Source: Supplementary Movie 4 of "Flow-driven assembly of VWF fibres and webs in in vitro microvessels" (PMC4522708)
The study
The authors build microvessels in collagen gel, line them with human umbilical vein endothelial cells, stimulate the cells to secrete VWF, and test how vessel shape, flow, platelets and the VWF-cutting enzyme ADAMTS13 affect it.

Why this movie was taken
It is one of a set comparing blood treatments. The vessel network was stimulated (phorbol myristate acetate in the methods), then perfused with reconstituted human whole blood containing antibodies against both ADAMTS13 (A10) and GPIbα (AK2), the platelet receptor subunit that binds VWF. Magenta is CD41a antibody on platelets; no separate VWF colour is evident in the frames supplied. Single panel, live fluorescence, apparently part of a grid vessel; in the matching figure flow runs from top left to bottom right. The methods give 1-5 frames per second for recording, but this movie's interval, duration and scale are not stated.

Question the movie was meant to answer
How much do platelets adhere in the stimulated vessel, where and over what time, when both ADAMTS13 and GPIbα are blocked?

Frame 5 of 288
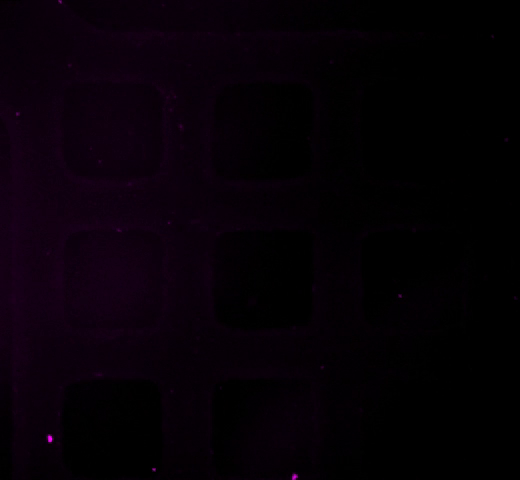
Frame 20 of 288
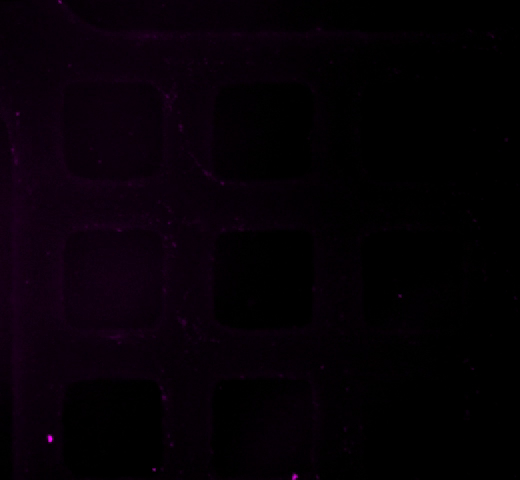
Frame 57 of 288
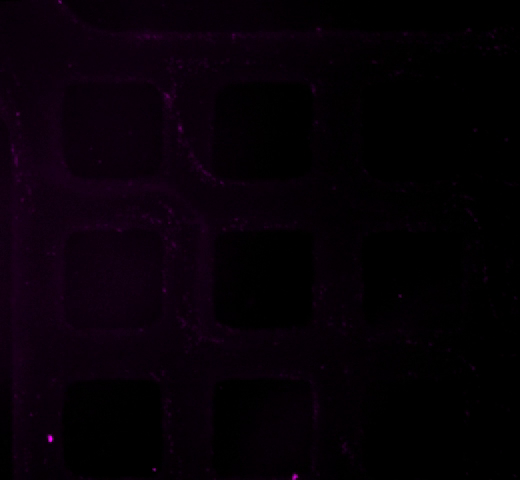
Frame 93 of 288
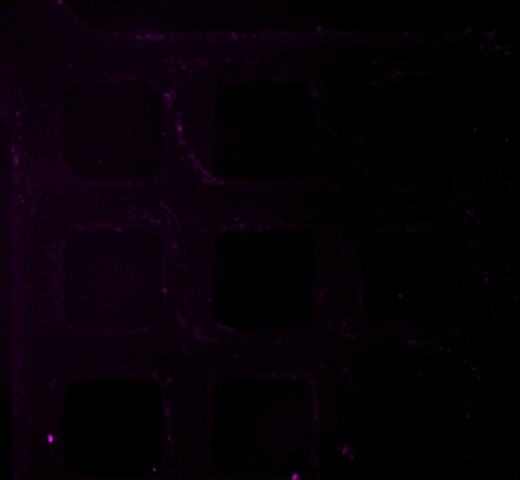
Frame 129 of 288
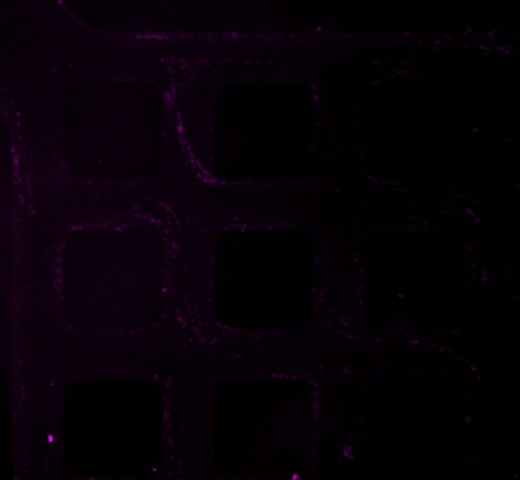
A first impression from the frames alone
The main strand crosses the side channel from one wall to the other and bows gently, unlike a wall-hugging flow line. Seen: platelets line a curve from the downstream corner of the first island to the lower corner of the second, crossing most of the channel width and bulging toward the lower part of the channel. Its course is stable throughout. Established: in steady laminar flow, fluid near one wall of a straight channel largely stays near that wall, while a line held at both ends bows in the direction of drag. Inference: this favours a tension-bearing fibre that cuts across the bend to its inner corner over platelets merely marking a slow-flow boundary. The bow fits flow down the side channel, but local flow was not measured and the depth of the strand is unknown.

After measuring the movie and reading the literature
A VWF fibre bridges a vessel branch
A platelet-dotted line runs from the corner of one gel island across a small vessel branch to the corner of the next, cutting across the calculated flow as an anchored protein fibre would, and the source paper already reports and shows such corner-to-corner fibres.

The movie asks how many platelets stick in a stimulated vessel grid when ADAMTS13 and GPIb are both blocked. Few do, but those that stick pick out a line in the first inner branch. The first reader proposed that it is a fibre under tension crossing the branch rather than platelets tracing a slow-flow boundary.

First, what cannot be tested here: the movie has no VWF colour, depth, flow measurement or flow pause. That the line is VWF, suspended and taut is inference. It is also one strand in one movie; 0 of 2 comparable movies repeat it.

The line itself is real. It leaves the upper right corner of the first island and reaches the lower left corner of the second. Field drift is at most 0.35 px. Traced automatically, its course varies by a median of 2 px, up to 5 px in some rows, while its contrast rises about fourfold. It fills in from sparse spots, as expected if platelets decorate an existing structure, and later resolves into two sub-strands with a platelet fan above.

I solved Stokes flow in a grid of the measured proportions. In the straight part of the branch the flow is within 3 degrees of its axis, while the line is 11-32 degrees off. The share of flow to its left climbs from 3-6% to 99% at both depths tried. With the automatic trace and shifted walls the line still crosses 64-81% of the flow. It is therefore not one streamline of that flow, and the paper's own COMSOL streamlines also run along the branch.

Some measurements do not help the reading. The bow points the way drag would push, but so does a streamline turning the corner, and Movie 1's near-wall strand is equally oblique there. The bow is not constant either: it falls from 10 to 7 px, through a switch between sub-strands or slight straightening. The branch below shows no clear crossing strand.

The best explanation is a VWF fibre bundle anchored at two inner corners, and the paper already says this kind of thing. It reports fibres crossing the lumen 'in the shortest path between branch corners', shows them with VWF stain, in the centre plane, and in this same inlet branch with a very similar course. Figure 6d's double-blocked row shows a faint curve of this shape, and Figure 6i shows VWF crossing between islands in this treatment. Biofilm streamers between corners are a mechanical parallel. The reading is right but ordinary for this paper.

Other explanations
(1) Platelets marking a streamline (about 4%). For: Movie 1's near-wall strand is also 31-41 degrees off axis in the lower branch, so the lower bend could be a corner-turning streamline. Against: the crossing already present in the straight part. (2) Strand lying on floor or roof with several attachment points (about 8%). For: no depth information; the paper reports that a few wall strands deviate from flow. Against: smooth course between two corners and shared sub-strand end. (3) Recirculation or slow-flow boundary (under 2%). Against: none in the model flow or in the paper's COMSOL streamlines. (4) Drift or repeated frames: excluded.

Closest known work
PMC4522708 (opened; the source) is nearest: same system and same corner-to-corner path, with VWF stain and depth. Left as new: only the time course of platelet decoration on this one strand and its bow, neither commented on. PMC4904103 (opened passages): cites Rusconi et al. 2010, biofilm streamers starting at corners and attached only to the lateral walls; a mechanical parallel in another material. PMC11797557 (opened passages): VWF-platelet strings and tangles in endothelialised channels; no corner-to-corner fibre in the passages read. PMC6863762 (abstract only): VWF nets in high-shear arterial thrombosis.

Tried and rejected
Bow as evidence of tension: rejected, a corner-turning streamline is concave the same way. Lower-segment angle: rejected, Movie 1 gives 31-41 degrees. Claim of a constant bow and of 1-2 px stability in all rows: withdrawn after a check. The main movie's mid-branch orientation from the structure tensor is only about 10 degrees, as large in size as Movie 1's -11, so its sign, not its size, separates them. The branch below in the main movie gives 5 degrees mid and 30 degrees low: not a clear crossing strand. Bright-spot y changes 126-129-127: not read as sliding. Lateral jitter 0.24-0.89 px: confounded by platelet brightness. Second branch of the top row (57 degrees, coherence 0.45): unused.

